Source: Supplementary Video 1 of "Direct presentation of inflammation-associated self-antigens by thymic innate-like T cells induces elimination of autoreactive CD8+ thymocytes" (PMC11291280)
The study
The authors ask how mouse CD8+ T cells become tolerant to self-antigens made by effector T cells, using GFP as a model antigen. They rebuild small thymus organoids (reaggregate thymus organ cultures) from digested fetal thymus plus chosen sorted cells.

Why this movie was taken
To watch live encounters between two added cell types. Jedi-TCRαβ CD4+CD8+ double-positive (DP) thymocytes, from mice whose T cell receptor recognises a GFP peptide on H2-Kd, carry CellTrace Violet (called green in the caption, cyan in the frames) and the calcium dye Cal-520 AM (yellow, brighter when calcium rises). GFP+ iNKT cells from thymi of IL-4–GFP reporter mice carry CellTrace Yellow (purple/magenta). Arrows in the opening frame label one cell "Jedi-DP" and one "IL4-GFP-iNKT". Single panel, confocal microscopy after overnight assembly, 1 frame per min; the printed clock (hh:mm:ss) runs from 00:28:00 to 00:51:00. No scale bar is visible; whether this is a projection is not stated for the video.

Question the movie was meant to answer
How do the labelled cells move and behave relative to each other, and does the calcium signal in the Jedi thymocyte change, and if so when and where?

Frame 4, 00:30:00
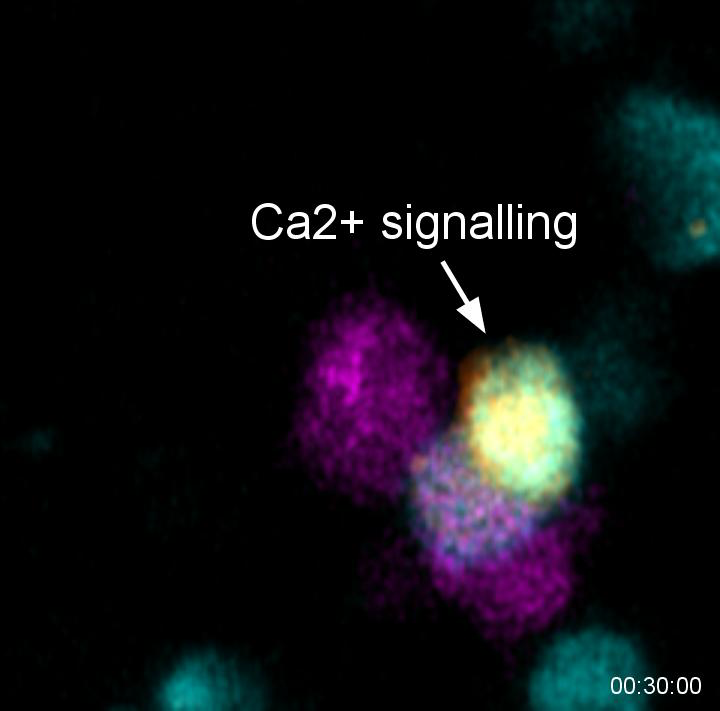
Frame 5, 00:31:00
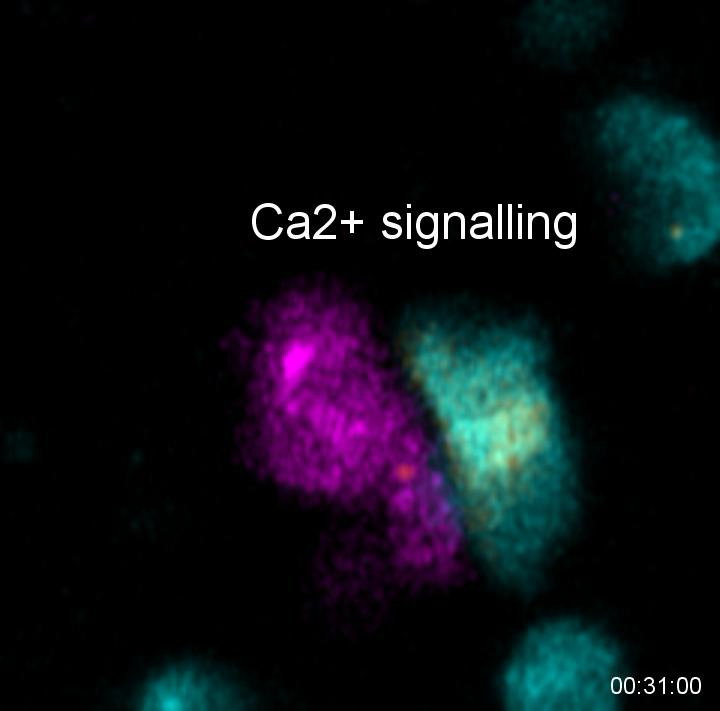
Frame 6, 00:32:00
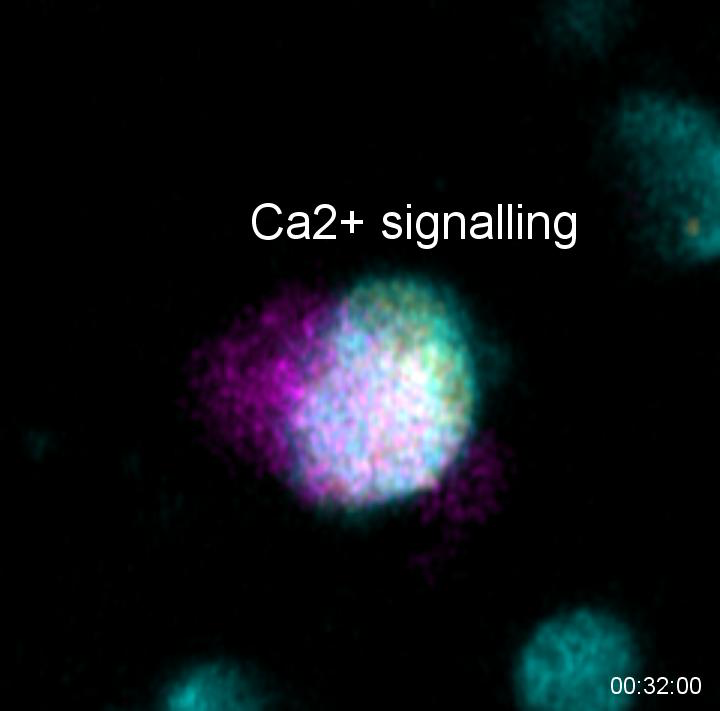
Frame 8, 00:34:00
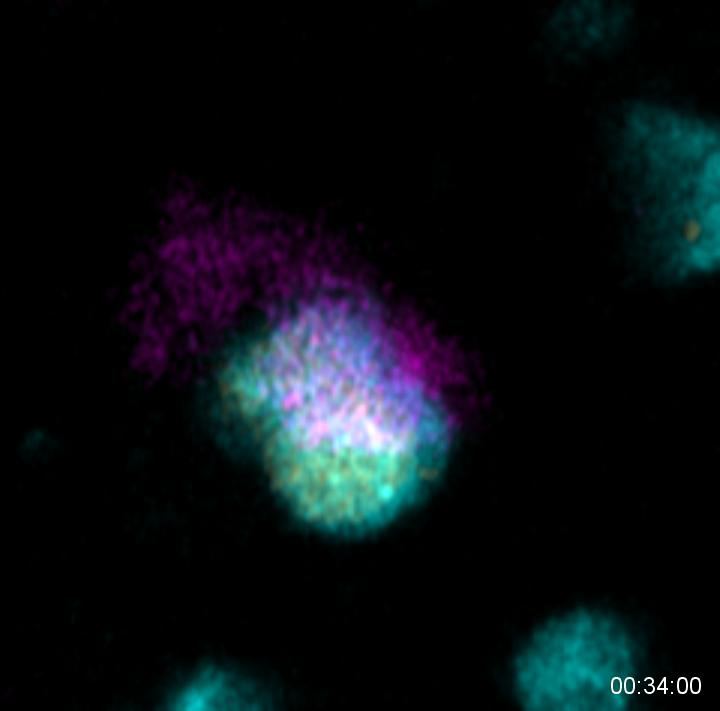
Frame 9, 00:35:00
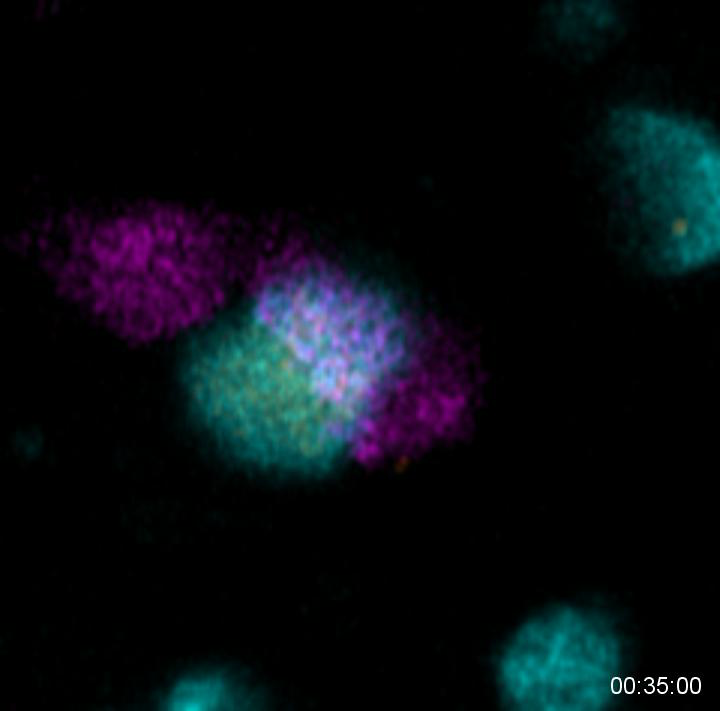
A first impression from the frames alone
An iNKT cell behaves like a direct antigen-presenting cell: the same pair gives two separate calcium episodes. Seen: Cal-520 is raised at 29:00-36:00 and again at 44:00-46:00. Both peaks (30:00, 44:00) coincide with broad apposition to the same iNKT body, and the signal is near bystander level between them and after separation. Non-contacting Jedi cells stay dark throughout. Known: thymic presentation to DP cells is usually assigned to epithelial and dendritic cells, but mouse T cells carry MHC class I. Inference: an effector-type T cell can display its own product and trigger a thymocyte directly and repeatedly, without antigen handover to a stromal cell. Caveats: one pair, and peptide specificity is not tested in this movie.

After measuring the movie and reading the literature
Immune-cell contact triggers two calcium bursts, already published
One developing T cell shows two bursts of calcium while meeting one GFP-making T cell, which is the event the authors made the movie to show and back with controls in their paper.

What would settle this movie is missing from it: calcium was never scored with iNKT cells lacking the presenting H2-Kd molecule. The one test I could run inside the movie, whether calcium follows contact, did not reach significance: elevated in 10 of 16 touching frames against 1 of 8 others, p = 0.125. With one pair and 24 time points that test is weak.

What is seen is simple. One Jedi thymocyte raises its calcium dye at clock 29-36 and again at 44-46, both times with the same GFP+ iNKT cell. In magenta-free pixels yellow over cyan goes from 0.015 to 0.95, sits at 0.017-0.031 for seven minutes, then reaches 0.46. Two of two measured neighbours stay flat, and isolated iNKT pixels are almost free of yellow. The episodes are not an overlap or bleed-through artefact, though the brightest frames clip.

Several measurements cut against a neat contact story. The first rise precedes visible overlap, with outlines 22-31 px apart, although a faint iNKT foot is near. Projected contact at 37-39 is silent. A small rise appears at 50-51, at 50 without nearby contact.

The other movies point the same way, with limits. Two of two GFP movies brighten at contact: Video 3 from 0.69-0.80 to 1.2-2.0, Video 4 from about 0.7 to 1.08 and back while still touching. The single wild-type movie stays at 0.00-0.01. Yet both GFP-movie thymocytes were already yellow beforehand, and yellow Jedi cells away from visible iNKT cells exist.

Direct presentation is supported by the paper rather than by this pair: no events in 134 wild-type contacts, about a third of 108 GFP contacts, and deletion abolished by H2-Kd mismatch in organoids and chimeras. For this pair I give it about 82%; spontaneous or stroma-driven calcium gets about 12%.

Nothing is new. It is the paper's title; both bursts are labelled in the video, and Fig. 6d prints this encounter at 28, 30, 39, 44 and 49 minutes. Extended Data 6g already plots single cells rising and falling after contact. By the authors' five-frame rule it is probably one contact with two episodes. The nearest independent paper, PMC6525199, imaged calcium on contact with epithelial and dendritic cells. What remains unreported, silent contact within one encounter, rests on one pair in projection and its cause is untested.

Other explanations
1. Spontaneous calcium, or triggering by an unlabelled stromal cell, coincident with iNKT contact. For: rise at 29:00 before overlap, faint rise at 50-51, shift test p = 0.125, raised non-contacting Jedi cells elsewhere. Against: no events in 134 wild-type contacts; further sharp rises at contact in Videos 3 and 4. About 12%.
2. Cross-presentation of iNKT GFP by stroma or Jedi cells. Against: H2-b/b GFP+ iNKT cells cause no deletion with H2-Kd stroma present, though read by deletion at days, not calcium. About 3%.
3. Antigen-independent adhesion or CD1d recognition. Against: wild-type iNKT cells give no events. About 2%.
4. Display artefact (overlap, bleed-through, clipping). Against: signal is in magenta-free pixels and isolated iNKT yellow is near zero. About 1%.

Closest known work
PMC11291280 (source, opened): same pair, same claim, same event in Fig. 6d. It also cites earlier peptide-pulsed thymocytes presenting antigen directly (those papers not opened). Left over: bursts are not counted per pair and within-contact silence is not discussed.
PMC6525199 (opened in passages), the nearest independent paper: thymocyte calcium rises on contact with mTECs or dendritic cells, including a report that some activated cells touch no visible presenting cell. Differs: presenting cell and single-positive stage.
PMC3660248 (opened in passages): DP thymocyte calcium and arrest on added cognate peptide; background mentions serial contacts. Differs: no T cell presenter.
PMC2958132 (listing only, not opened): B cells in negative selection of CD4 cells.

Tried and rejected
Whole-cell yellow was replaced by a magenta-free mask, because overlap and clipping inflate it. iNKT GFP bleed-through rejected. A raised value in the bottom-right bystander was clock text and vanished when masked. The circular-shift contact test did not reach significance. Video 3 first-pass values merged two Jedi cells at frames 5-9 and were remeasured. Video 4 automatic gap was wrong before contact (it reads 1 px where the image shows a dark gap), so I used the eye for onset. My earlier wording that the cells touch broadly at 42-43 was too strong: 42 is threshold-dependent and 43 is edge contact.

